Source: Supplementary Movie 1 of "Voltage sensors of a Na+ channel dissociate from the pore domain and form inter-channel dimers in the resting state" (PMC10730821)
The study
The authors use high-speed atomic force microscopy (HS-AFM) to film single NavAb channels, a voltage-gated sodium channel from the bacterium Arcobacter butzleri. Each channel has four subunits, each with a pore domain and a voltage sensor domain. They compare variants with different voltage dependence to see how these domains are arranged in different gating states.

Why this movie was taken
It shows the KAV mutant, which is in a complete resting state at 0 mV. There are no cells and no fluorescent markers. In the paper's preparation, purified channels are fixed by a C-terminal His-tag to Ni-coated mica and surrounded by a DMPC lipid bilayer, extracellular side up. The orange scale is presumably height (brighter is higher); no colour key is given. Single panel, about 50 nm across; scale bar 10 nm. The printed clock runs from 0.0 to 27.2 s, about 0.2 s per frame. The imaging buffer for this mutant is not stated.

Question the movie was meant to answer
What do KAV channels look like in this preparation, and how do their shape and arrangement behave over time?

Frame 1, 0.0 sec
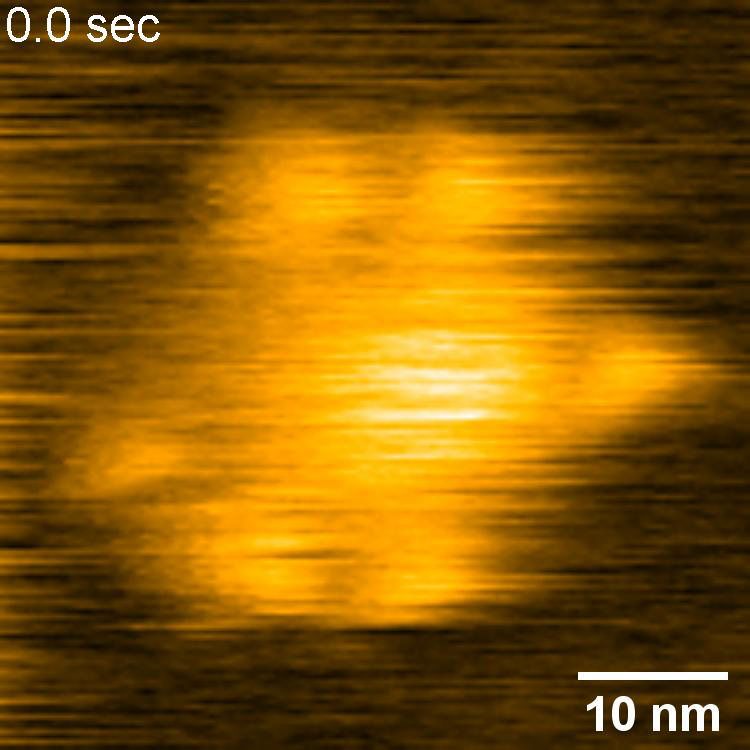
NavAb is a homotetramer. Four pore domains form a sodium-selective pore, and each subunit carries a peripheral voltage sensor domain (VSD) of helices S1-S4. Depolarization moves the charged S4 outward, and the S4-S5 linker transmits this to the S6 gate; hyperpolarization returns S4 to its inward, resting position. Because KAV already rests at 0 mV, the tip can examine resting channels without an applied voltage. The experiment asks how the VSDs sit around the pore in that state, and whether the arrangement is stable. Height supplies the contrast, so ion flow and S4 position are not visible.

At this first moment KAV lies in a cluster, not as one tetramer, which in known NavAb structures is about 10 nm wide. The raised patch spans about 43 by 34 nm, some 900 nm², whereas a lone KAV particle in the study's companion movie covers about 50 nm²; the study itself calls this movie clustering channels. About six lobes ring the patch: two pairs at opposite ends, each 11-12 nm apart, and one lobe on either flank. That spacing suits whole channels side by side better than the VSDs of one tetramer. The broad interior is highest off-centre toward one flank. No pore is resolved, and one noisy scan cannot assign domains or show mobility.

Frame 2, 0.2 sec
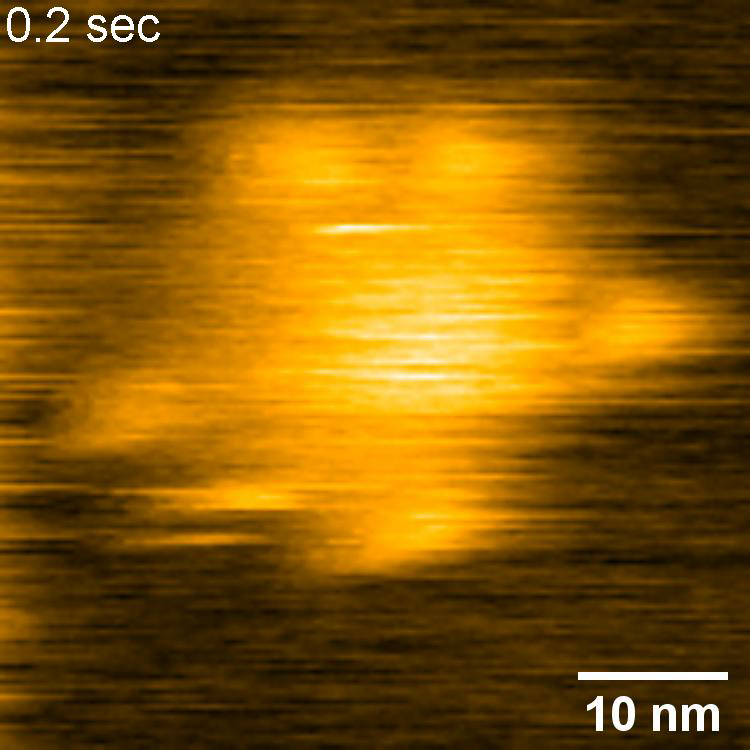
One edge particle of the cluster appears to be mobile while the rest holds together. The lobe in the end pair nearer the single flank lobe was a compact mound before. Now the tip finds it only as two short bands, the second displaced outward, with near-background height between and beyond them. Its partner stays continuous on many of the same scan lines, so a general loss of tip tracking is unlikely. The particle probably changed position while being scanned, within milliseconds to tens of milliseconds. If it is a whole channel loosely held at the cluster's edge, it could slide in the bilayer like this; a push from the tip, or a smaller part such as a VSD swinging out, could look the same.

The other five lobes and the high interior persist in the same order. All shift the same way by roughly 2-4 nm, which is more likely sample drift than gating. Two scans cannot show whether the mobile particle has left or will return.

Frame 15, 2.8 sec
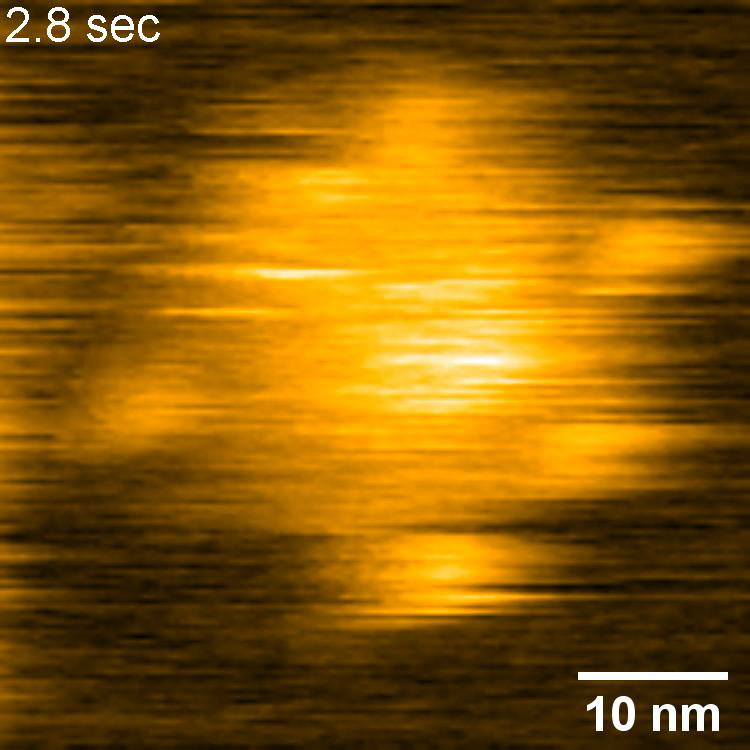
The edge particles are rearranging around an interior that stays intact. The particle that broke up at 0.2 s was back by 0.4 s, first drawn inward and raised beside the single-flank lobe, then a lower mound beside its partner until 1.6 s. Between 1.6 and 2.0 s its site emptied and a lobe appeared on the other side of the partner, at first streaky, then a clear mound by 2.8 s. The count stays near six, which favours relocation over loss. Either one particle passed its partner or both shifted round, in steps of roughly 10-24 nm.

The lobe on the newly occupied flank also moved about 5 nm toward the far end, while the opposite flank lobe barely moved. In the far-end pair, one member drew inward and rose to about the height of the interior from 2.2 to 2.6 s, then dropped by 2.8 s, leaving the pair staggered.

At 2.8 s the near-end lobe stands clear of the cluster and measures about 11 by 6 nm, close to a lone KAV particle in the companion movie (about 10 by 7 nm) and far larger than a VSD of about 3 nm. It is probably a whole channel, though a broad tip would widen a smaller body, and steps this long exceed what an S4-S5 linker would allow. Thermal sliding of loosely held channels is likely; tip pushing remains possible.

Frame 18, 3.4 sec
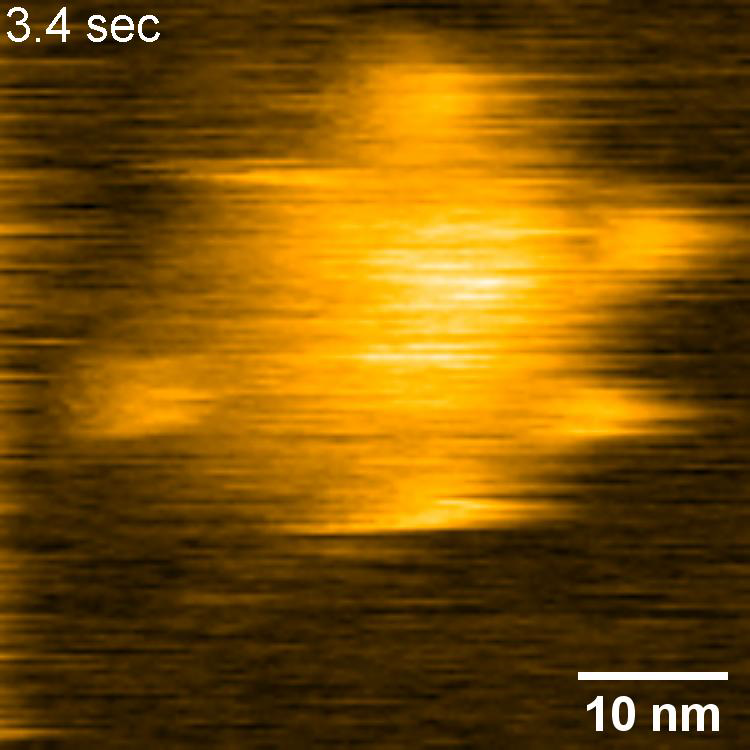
Individual edge particles keep changing place and height while their neighbours hold still, so the cluster is not drifting as one body. In the far-end pair, the member that had risen and dropped before 2.8 s rises again to about the height of the core at 3.0-3.2 s, then is gone by 3.4 s, leaving thin streaks near its site; its partner stays. A channel tilting or riding up on its neighbours, then sinking or merging into the interior, could do this, but the tip could also have lifted it.

At the near end, the remaining lobe slides about 5 nm toward the site vacated earlier, then by 3.4 s is back and about 4 nm closer in. Its abrupt outer edge suggests it may have moved mid-scan. The core's highest part also shifts about 5 nm toward the far end, so the interior is less fixed than I said. Only five lobes now stand out, which weakens my argument from a steady count of six. Loosely held resting channels at the edge of a cluster are a plausible, unproven explanation.

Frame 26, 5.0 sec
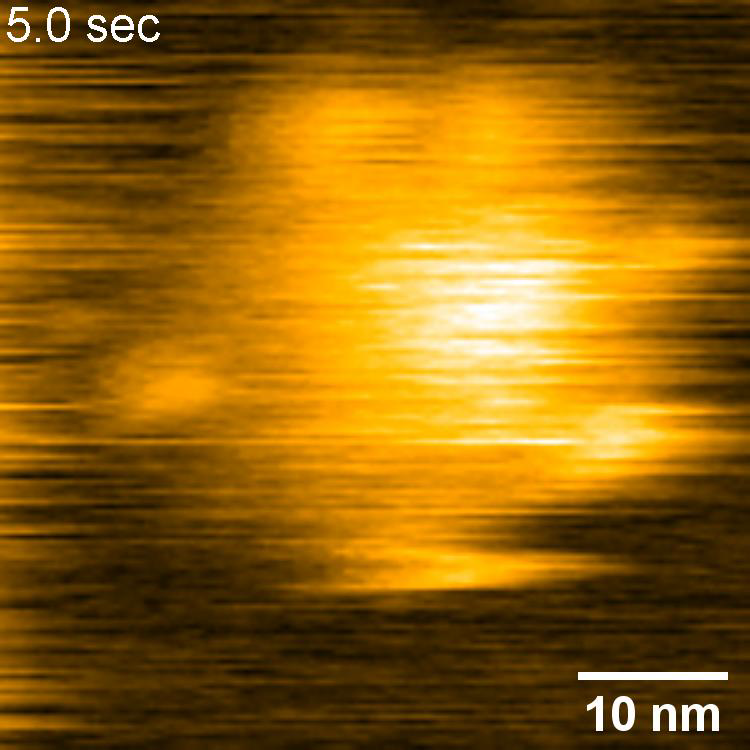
The edge particles leave and regain their positions, so this resting cluster looks mobile but not disintegrating. The far-end member that vanished by 3.4 s resurfaces at 3.6 s at core height, several nanometres inward, and settles by 4.0 s as a lower mound beside its partner, where it stays. It had probably been hidden over or within the interior.

The near side repeats the 2.0 s rearrangement in reverse and then undoes it. The lower lobe on the crowded flank breaks into bands at 4.2 s and is missing at 4.4 s, when the near end shows two lobes. By 4.6 s one lobe remains there and the flank site is refilled at ordinary height; at 4.8-5.0 s that particle rises well above the other lobes, though not quite to the core. Six lobes are again countable, so my doubt at 3.4 s was too strong.

Neighbours each stepping round by about 10 nm would fit, as would one withdrawing while another emerges. Reversibility suggests that something holds the channels to the cluster; contacts between their VSDs are one guess. Tip pushing remains possible.

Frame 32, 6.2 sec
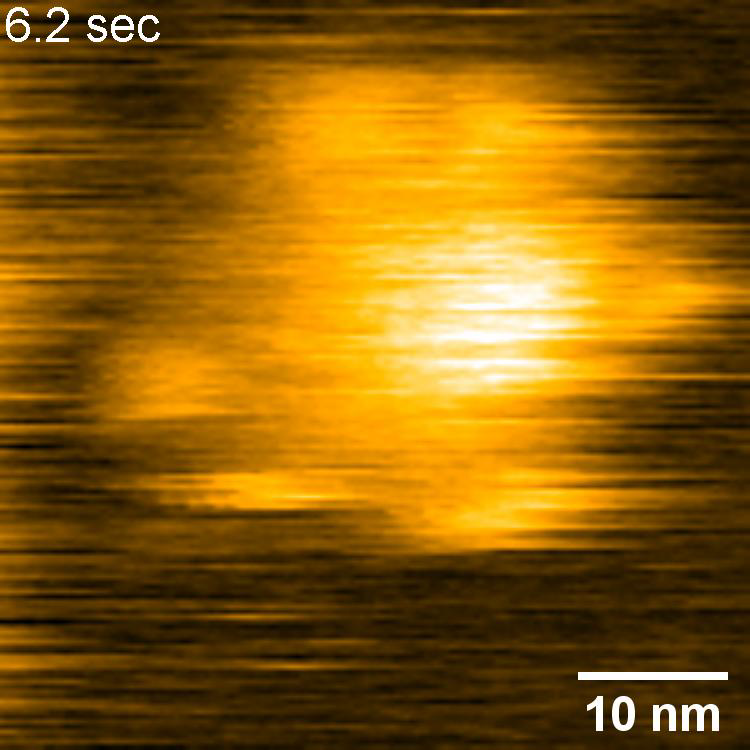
The edge particles step round the cluster one after the other, restoring the near-end pair. The near-end particle moves first: it draws inward by about 4 nm at 5.2 s, then by 5.4 s lies about 11 nm away, toward the single-flank lobe, where it swings back and forth by up to 8-10 nm. The lower particle on the crowded flank holds its place until 5.8 s, then reaches the near end in two steps of roughly 4-5 nm by 6.2 s, while its upper neighbour shifts about 3 nm the same way. The far-end pair and the lobe on the opposite flank largely stay put.

This favours neighbours each stepping round over my earlier alternative of one withdrawing while another emerges, although 0.2 s scans cannot exclude a swap. The second particle probably moved into space the first had vacated, as channels crowded along the edge of a cluster might. Tip pushing remains possible, and no voltage step accompanies these moves to suggest gating.

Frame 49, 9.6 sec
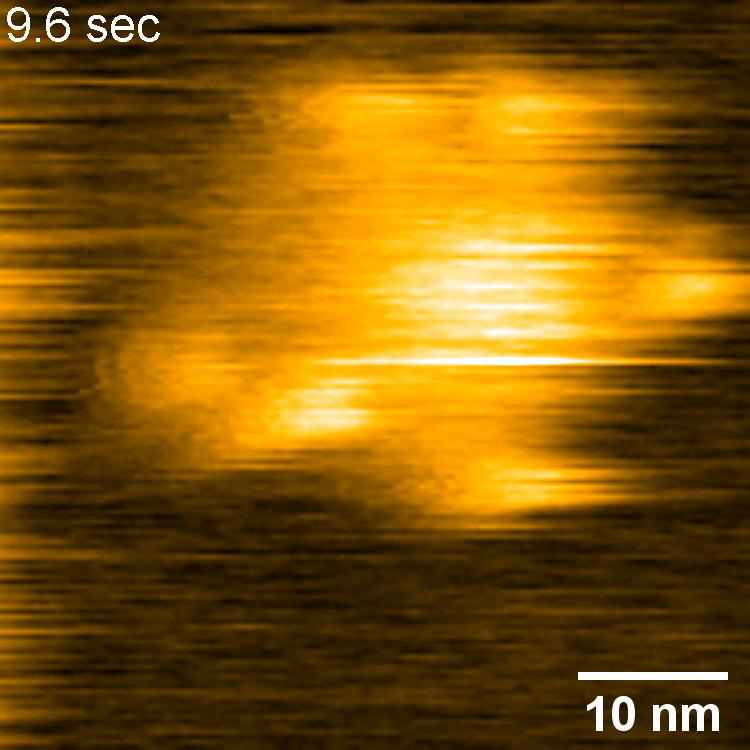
The edge particles at the near end keep wandering, but all six lobes remain countable, so the resting cluster is flexible without coming apart. The near-end particle that had just arrived from the crowded flank swings back that way by about 7 nm by 7.4 s, wavers there until 9.4 s, then has come about 4 nm back by 9.6 s. It shows up at intermediate positions, which again favours one particle moving over a swap.

Its partner usually wavers by about 5 nm but reaches some 10 nm toward the middle of the near end for one scan at 7.8 s, and is caught only as a thin band at 9.0 s, so it probably moved during the scan. From 9.4 s it lies about 7 nm inward of its 6.2 s position, beside the single-flank lobe, and stands almost at core height. The far-end particle did much the same between 2.2 and 3.8 s, so inward-moving channels may tilt or ride up on neighbours, though the tip could lift them.

The far-end pair and single-flank lobe barely move, so the motion is local, as for loosely held channels at one part of the edge.

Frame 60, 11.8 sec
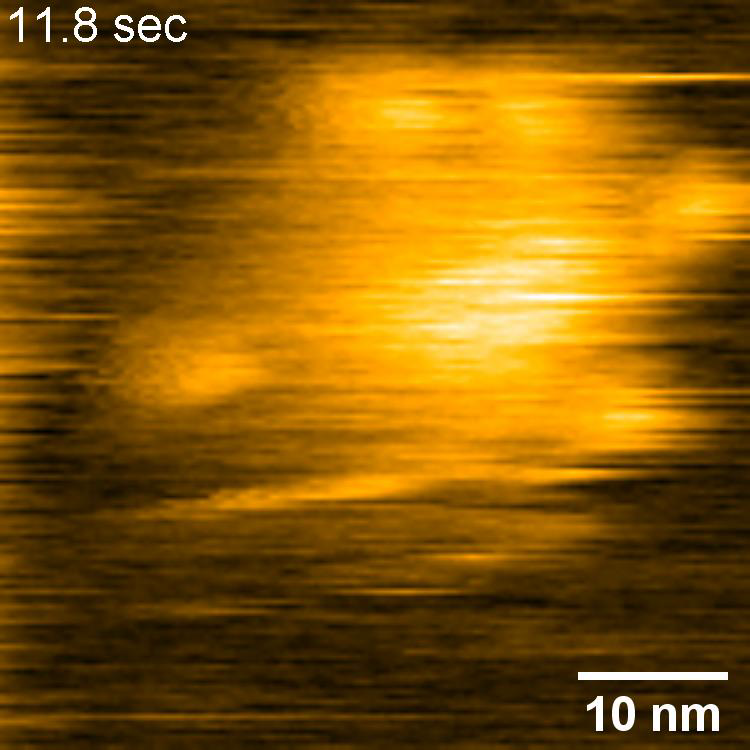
The particles on the crowded flank spread apart, and then the raised near-end particle loses its stable position. By 9.8 s the lower mobile particle has swung about 7 nm toward that flank. Its upper neighbour stays put until 10.6 s, looks spread between positions at 10.8 s, and by 11.0 s sits about 5 nm nearer the far-end pair, where it remains. The lower particle then wavers by about 3 nm. Crowding could couple them, though the delay makes direct pushing uncertain.

The inward particle beside the single-flank lobe holds near core height through 11.4 s, so its raised position lasts about 2 s. At 11.6 s it is only thin, low bands, and by 11.8 s a thin oblique streak lies several nanometres outward of its site, with low, broken traces beyond. Probably the particle dropped and moved as the tip scanned, but one cannot yet exclude tip dragging or loss of a channel. Five lobes remain clear; the far-end pair and core largely persist, so the rest of the cluster stays assembled.

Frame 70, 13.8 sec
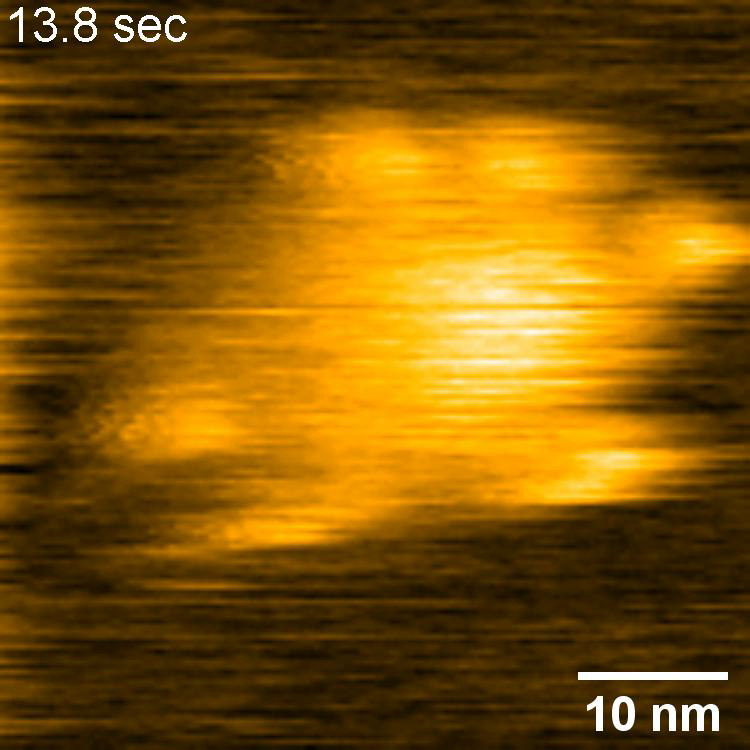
The near-end particle was not lost: it swings repeatedly round the near side of the cluster. At 12.0 s a clear mound stands at the near end toward the crowded flank, and at 12.2-12.4 s in the middle of the near end. It is broken beside the single-flank lobe at 12.6 s, compact and near core height there at 12.8 s, back at the near end by 13.2 s, and beside that lobe again, lower, from 13.4 to 13.8 s. The swings span about 10-16 nm, some within one 0.2 s scan, too long for a VSD on its S4-S5 linker. A whole channel sliding along the edge is more likely; its His-tag anchor must then be loose. A swap or tip pushing remains possible.

The upper crowded-flank particle moves too: at 12.8 s it is a thin streak with a second mark between it and its lower neighbour, at 13.0 s it sits about 5 nm toward that neighbour, and by 13.4 s it has returned.

From 12.6 to 13.6 s a low, faint body hops about beyond the near end, several nanometres per scan, perhaps a loose molecule.

At 13.8 s six lobes and the core persist, displaced together by about 3 nm, so that shift is probably drift.

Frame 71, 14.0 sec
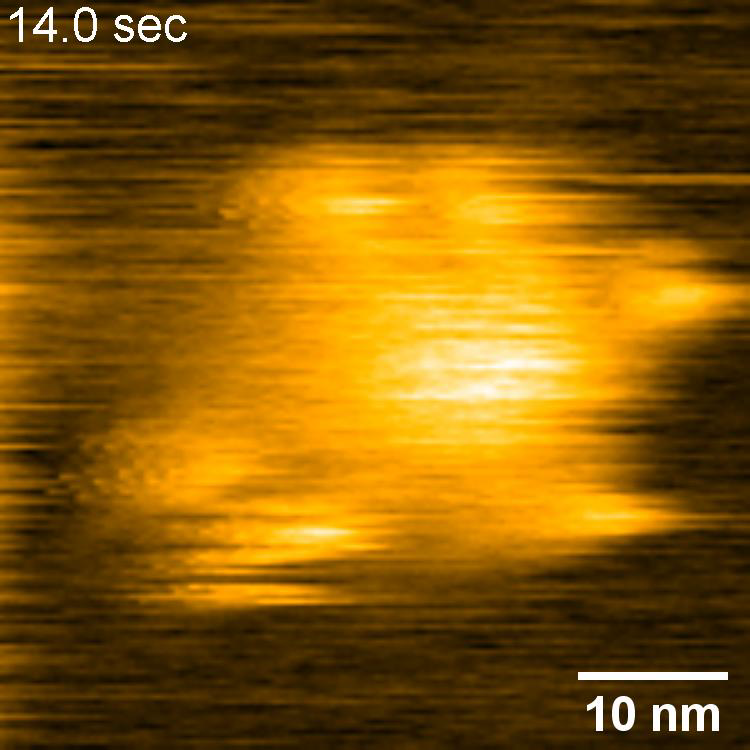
The near-end particle beside the single-flank lobe is still unsettled, while the rest of the cluster moves as one body. The tip records this particle twice: as a short ridge a little higher than the other lobes but below the core, and as a thinner, lower band about 6 nm away and farther out, with near-background height between them. A particle that moved during the scan would give this split, as probably happened at 0.2 s, although brief loss of tip tracking or a second loose protein could too. The high part is inward again and the low part outward, which fits the earlier idea that inward moves involve tilting or riding up on neighbours. It doesn't show which position came first.

The far-end pair, the core, the single-flank lobe and the upper crowded-flank particle all shift by about 3-4 nm in the same direction, so this is probably drift rather than rearrangement. After allowing for it, the lower crowded-flank particle moves only 1-2 nm, too little to interpret. The mobility therefore stays local, as expected for one loosely held channel at the edge of a stable cluster.

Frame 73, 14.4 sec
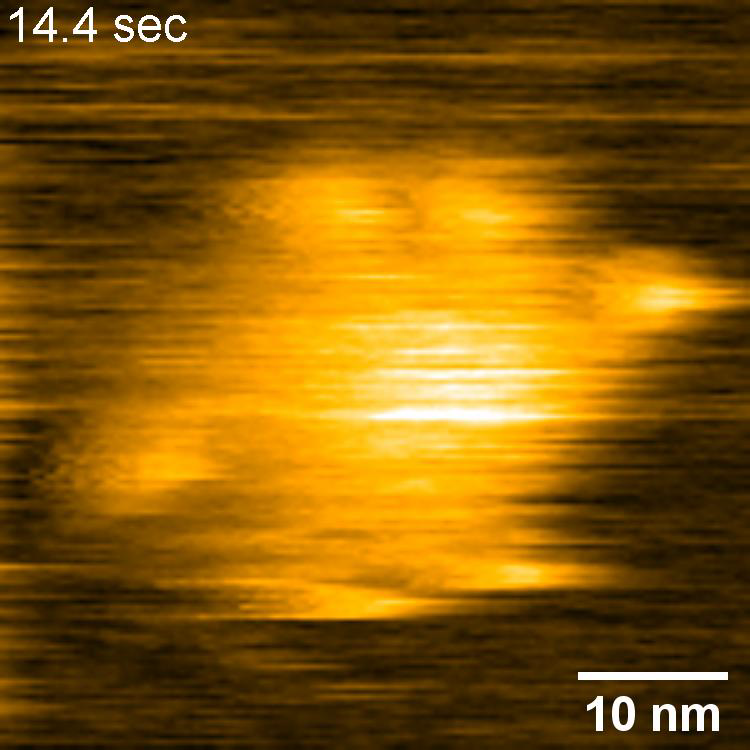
The near-end pair is re-forming as two mobile particles converge. The particle that was recorded twice at 14.0 s still appears as two bands at 14.2 s, now only about 1-2 nm apart and farther outward. By 14.4 s it is one lower mound about 2-4 nm nearer the middle of the near end, away from the single-flank lobe. This favours one moving particle over a second loose protein, and again links the outward position with lower height. Its abrupt outer edge suggests it may still be moving mid-scan.

The lower crowded-flank particle barely moves until 14.2 s, then swings about 8 nm toward the near end in one scan. The pair's spacing falls from about 21 to 12 nm, roughly one channel width, while the far-end pair and upper crowded-flank particle hold nearly still. Here the two approach each other, so the vacated-space explanation at 6.2 s doesn't fit this return. Neighbouring channels that slide independently until they meet would fit better, although tip pushing remains possible.

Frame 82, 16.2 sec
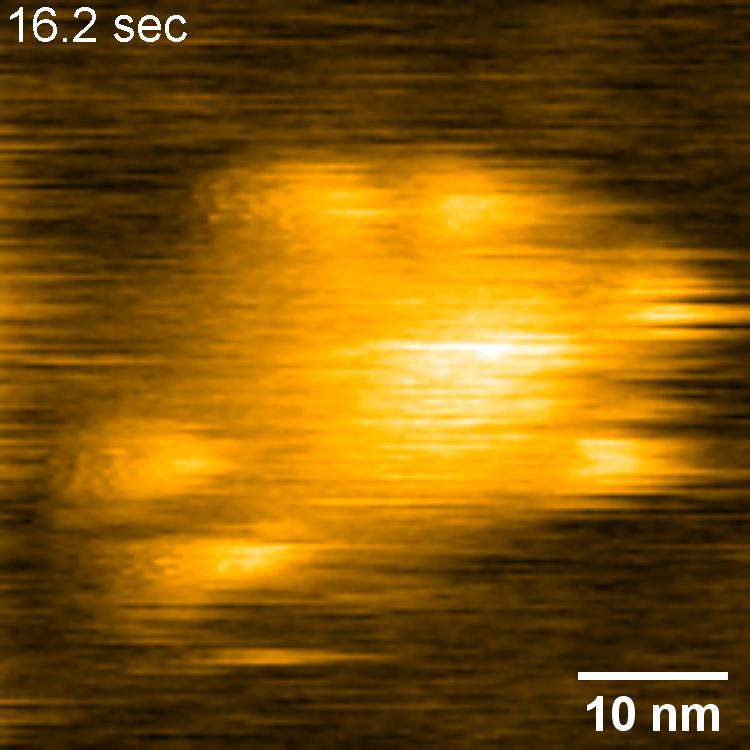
The two mobile near-end particles separate in stages, opening a gap that shows the edge of the cluster is as flexible as its lobes. The lower crowded-flank particle leaves first: it is back on its flank at 14.6 s, streaky at 14.8 s, briefly near its 14.4 s place again at 15.0 s, and settles on the flank from 15.2 s, about 9 nm away. The other particle swings about 10 nm toward the crowded flank between 15.0 and 15.2 s, appears as two bands at 15.6 s, probably from moving mid-scan, and returns. Between 16.0 and 16.2 s it jumps about 9 nm to lie beside the single-flank lobe, lower than the core. Their spacing grows from about 12 to 26 nm, so the pair at 14.4 s was only transient.

Much of the raised material between them falls toward background, so that part of the interior probably travels with the edge channels. Six lobes remain, and the far-end pair and single-flank lobe largely hold. Loosely held channels sliding along the cluster's edge suit this, but a low extension at 16.0 s could be a double record or another loose protein, and tip pushing remains possible.

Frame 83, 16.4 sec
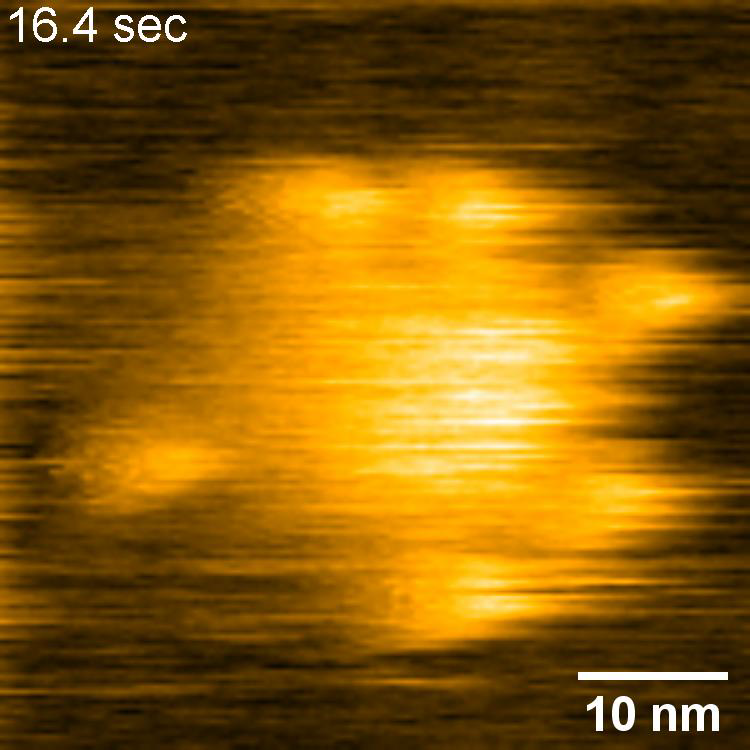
The near-end particle swings away from the single-flank lobe and rejoins the lower crowded-flank particle, so the gap that opened at 16.2 s was reversible. Its old site falls to background, and one clear mound now stands about 16 nm away toward the crowded flank, still lower than the core. The lower crowded-flank particle moves only about 3 nm toward it, and their spacing drops from about 26 to 12 nm.

Raised material again links this pair to the core and disappears beside the single-flank lobe, supporting the idea that the flexible edge travels with its particles. The spacing matches that at 14.4 s and is close to the width of one NavAb tetramer, so the two may be channels lying side by side, although contact isn't resolved.

The far-end pair and single-flank lobe hold, and six lobes remain. A 16 nm move within one scan is too long for a VSD held by its S4-S5 linker; a whole channel sliding or pivoting along the cluster's edge is more likely, and a swap or tip pushing could also explain it.

